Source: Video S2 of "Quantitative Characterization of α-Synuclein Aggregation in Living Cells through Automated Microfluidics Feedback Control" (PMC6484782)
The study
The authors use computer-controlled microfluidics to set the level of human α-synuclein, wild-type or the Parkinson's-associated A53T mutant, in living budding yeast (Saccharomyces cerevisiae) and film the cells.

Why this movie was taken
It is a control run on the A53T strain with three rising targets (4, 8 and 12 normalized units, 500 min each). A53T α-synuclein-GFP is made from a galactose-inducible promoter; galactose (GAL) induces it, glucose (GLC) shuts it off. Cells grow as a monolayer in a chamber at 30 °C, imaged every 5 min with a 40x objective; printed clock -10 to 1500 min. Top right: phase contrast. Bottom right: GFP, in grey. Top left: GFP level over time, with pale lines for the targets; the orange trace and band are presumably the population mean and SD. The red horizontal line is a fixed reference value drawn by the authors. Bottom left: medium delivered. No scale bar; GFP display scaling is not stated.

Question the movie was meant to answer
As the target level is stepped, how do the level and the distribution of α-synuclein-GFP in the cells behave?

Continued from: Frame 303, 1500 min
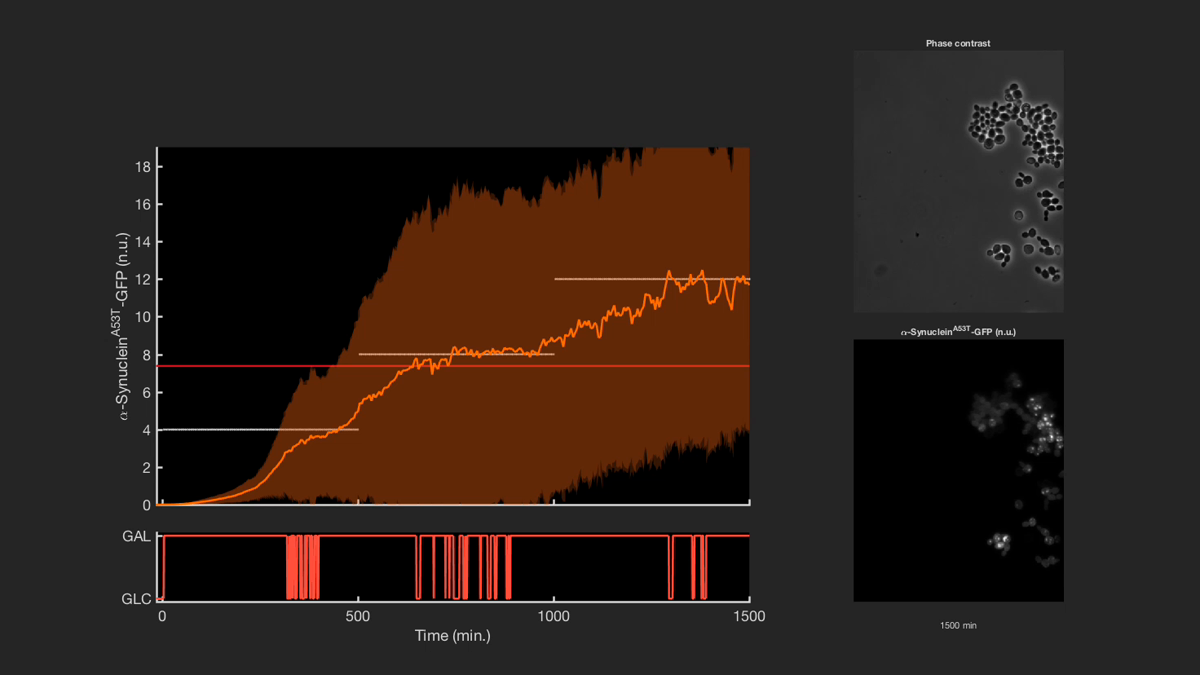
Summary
These yeast make A53T α-synuclein-GFP when galactose frees Gal4. Glucose stops new synthesis, so existing protein falls only by growth dilution and any degradation. After galactose arrived near 0 min, the mean stayed almost flat for an hour, then accelerated after about 250 min, consistent with GAL positive feedback. Glucose pulses (about 320-400 min) held it near 3.6. Renewed galactose carried it past 4, across the reference line near 640 min, and to a plateau of 8-8.4 at about 750-960 min. The climb to 12 was slower, taking until about 1290 min under uninterrupted galactose, probably because near-maximal synthesis was offset by growth. The mean then stayed near 12, with dips to 10.5 probably caused by changes in the cells counted. Cells never became uniform: the SD roughly matched the mean through mid-movie, then fell to about two-thirds of it. The brightest group went from about 2.4 times the right-edge cluster's brightness at 750 min to about 1.2 times at 1500 min, so other lineages caught up. Compact spots appeared first in the brightest group, soon after in one right-edge cell (about 500 min), and later in many more.

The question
The movie answers this partly. The level is clear: the mean rises stepwise towards each target, approaching 4 late and holding well at 8 (750-960 min) and less steadily near 12 (1290-1500 min). The mean hides wide cell-to-cell variation, shown by the SD band from 370 min onward. Within cells, early signal includes brighter rims (180 min), consistent with membrane binding. Compact spots resolve in the brightest cells by 560 min and spread along the right edge through 1500 min. The first spots appear while the mean is still below the reference line, whose value matches the A53T aggregation threshold of 7.4 that the authors name for another movie. The brightest group, however, is then roughly three times as bright as the average, so its own level is probably already above the line. Foci therefore accompany each cell's own dose rather than the mean. Because dose and time rise together, and the display is rescaled to the brightest cells, neither a threshold nor true aggregation is shown.

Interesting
1. Stalled growth is not tied simply to dose. The brightest group budded at about 400-500 min, stalled until about 1130 min, then one bud enlarged and itself budded by about 1440 min. Yet a dim pair never budded after shedding its buds near 205 min, and an almost GFP-dark cell kept one stalled bud for hours, then lost it and turned pale. In the authors' companion movie with the same three targets, labelled without A53T, cells filled the chamber by about 985 min. General stress, local washout and α-synuclein could each contribute; confidence is low. Track lineages, and compare GFP alone at matched levels in the same chamber position.

2. Neighbouring relatives share brightness, and the upper cluster's left arm glowed only late, while its early leaders stopped standing out. Daughters may inherit protein, an active GAL state or gene dosage. I am fairly confident of the pattern, not the cause. Pair the fusion with a second GAL-driven reporter: correlated signals would implicate the switch, uncorrelated ones the fusion's dosage or turnover.

3. Right-edge cells acquired spots while their cluster kept gaining cells, and the late daughters in the brightest group were dim beside spotted elders. Mothers may therefore retain foci while division goes on, at least in some cells. Confidence is moderate; overlapping cells or membrane folds could mimic spots. Confocal tracking with a vesicle marker, photobleaching, and a glucose chase would test their nature, inheritance and reversibility.

